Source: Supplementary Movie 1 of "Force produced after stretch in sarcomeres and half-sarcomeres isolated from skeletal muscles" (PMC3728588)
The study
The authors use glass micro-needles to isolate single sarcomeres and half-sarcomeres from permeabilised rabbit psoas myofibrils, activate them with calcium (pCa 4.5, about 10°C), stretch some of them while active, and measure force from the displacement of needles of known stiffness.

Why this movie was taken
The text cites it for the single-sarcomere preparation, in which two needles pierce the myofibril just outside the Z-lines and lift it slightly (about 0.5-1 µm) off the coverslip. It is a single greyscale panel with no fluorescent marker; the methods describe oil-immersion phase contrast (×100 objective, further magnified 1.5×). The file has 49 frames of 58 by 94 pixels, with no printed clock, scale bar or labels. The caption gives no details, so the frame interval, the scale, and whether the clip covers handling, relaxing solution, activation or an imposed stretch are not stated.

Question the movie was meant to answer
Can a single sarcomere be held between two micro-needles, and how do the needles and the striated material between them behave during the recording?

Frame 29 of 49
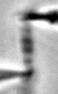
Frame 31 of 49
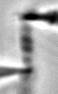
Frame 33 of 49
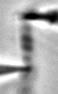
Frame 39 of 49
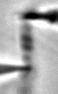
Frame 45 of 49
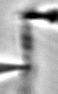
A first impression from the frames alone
The piece of myofibril outside the lower needle is apparently stretched while the held part shortens. Seen: from frame 29 to 33 the lower needle moves toward the upper needle, while the dense band beyond it stays almost still. A paler stretch opens between them, and a tapering wedge of grey material hangs from the needle (clearest in frames 33-49). By eye the needle-to-band distance grows by roughly a third to a half. Inference: if this is continuous myofibril, it is strained far more than the sarcomere is shortened, so titin and any bound cross-bridges there would pull back on the needle. The needle would then report inside force minus outside force. The wedge favours drawn-out material over clean slip, but does not exclude slip. The clip may therefore contain a substantial stretch, in the segment nobody is measuring.

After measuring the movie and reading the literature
Muscle beyond one needle lengthens in the image
In one of two movies, as a needle moves inward and the held muscle unit shortens by about 6%, the blurred piece of the same thread just beyond that needle becomes about half as long again in the image; whether it is truly strained, and whether it pulls back on the needle, is untested.

Not testable in this file: whether the outside piece carries tension, how high it sits above the glass, and what bands further out do. The claim below is therefore about lengths in the image, for one event in one myofibril, in 1 of 2 movies. Movie 2, a half-sarcomere preparation, does not repeat it: its outer piece swings into line without axial stretch.

In this preparation the myofibril is pierced and lifted, and the figures show it continuing uncut beyond the needles (Fig. 4D). From frame 29 to about 35 the lower needle moves 7.4 px inward while the band beyond it stays put. Needle-to-band distance rises from 14.1 to 21.7 px (+54%) as the held sarcomere shortens from 30.3 to 28.5 px (-6%). The tracker reads back imposed shifts of 1-4 px.

Slip of the needle through the myofibril was the first alternative. The distance from the held sarcomere's lower Z-line to the band, which does not depend on the needle, grows 17%, so pure slip fails. Yet the needle also comes 2.7 px nearer that Z-line, so about a third of the apparent stretch could be slip or shortening of the inner part of the neighbour. The wedge adds little: most of it travels with the needle from before the event.

Focus was the second. The needle does change focus, but at frame 31 the Z-to-band change is 61% complete and shaft darkness has made 2% of its change. Later, focus may account for about 0.9 of 4.8 px. The needle's halo makes the band's position uncertain by 0.5-2 px, in a direction that would make the lengthening larger, and the band is trackable only in part of its width. Slack or slope in the outer piece remains the strongest rival, since needle focus does not report it.

The cause of the movement is also open. The upper needle moves away from the lower one, which rising tension in the held part would not do, so flow or a manipulator may contribute.

By inference from spacing, the needle may split the neighbouring sarcomere near its M-line, with the outer half lengthening. A pull opposing the held sarcomere would follow if that half is attached and taut. Neither was measured.

The paper's text and four figures do not discuss the outside piece. The nearest preparation, PMC4453107, does not mention it in the passages read; weak sarcomeres elongating in series is known (PMC7726039). What is new is one measured example. Full-field tracking before and after cutting the outside piece would decide.

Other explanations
1. Pure slip along unstrained myofibril: about 5%. Test run, Z-to-band: +4.8 px, against it. Partial slip stays open: lower Z-to-needle falls 2.7 px against 1.1 px at the upper end.
2. Slack take-up or changing slope of the descending outer piece: about 30%. For: samples lifted 0.5-1 um or about 2 um (Fig. 4C); outside out of focus in Fig. 4D; Movie 2's outer piece only straightens. Against: at an assumed 0.09 um/px, about 1.5 um of height loss would be needed, above the single-sarcomere lift; no focus change of the needle during the first 61% of the lengthening. Needle focus does not report the slope or slack of the outside piece, so this rival is weakened, not excluded.
3. Band is debris or another object: about 10%. Against: on the axis, similar width, continuous grey material. Not settled, as it is cut by the frame.
4. Needle motion caused by flow or manipulator: about 35% as cause of the movement, compatible with stretch of the outside piece. For: upper needle 17.2 -> 15.5, away from the lower one; Z-Z falls only 6%, against roughly 15-20% in Fig. 1A.

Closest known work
Nearest preparation: PMC4453107 (opened, passages): same laboratory, two needles outside the Z-lines, same lift and force readout; outside segments are not mentioned in the passages read.
Nearest principle: PMC7726039 (opened, passages): in series, strong sarcomeres shorten while weak ones elongate and titin stiffness contributes. That is within a mounted myofibril, not outside a needle.
PMC9092595 (opened, passages): review of methods, covers lever compliance and fixation; no outside-segment correction in the passages read.
PMC4821266, PMC10808998: listings only.
Left as new: one measured example of the piece beyond a single-sarcomere needle lengthening in projection. The mechanical principle is not new.

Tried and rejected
First tracker with fixed windows hit its limits after frame 31; replaced by nearest-extremum tracking. Bottom-strip template matching gave small shifts contaminated by the needle halo; not used. Movie 2's vertical gap suggested a stretch that vanished along the axis. Camera jitter was a weak control for the band; imposed shifts were used instead. The wedge as newly drawn-out material: mostly rejected. Focus change as the whole explanation: mostly rejected on timing, though within-phase correlation leaves about 0.9 px. Estimating the outside force from Fig. 2: dropped, because scale, tilt and which length to use change the answer too much.

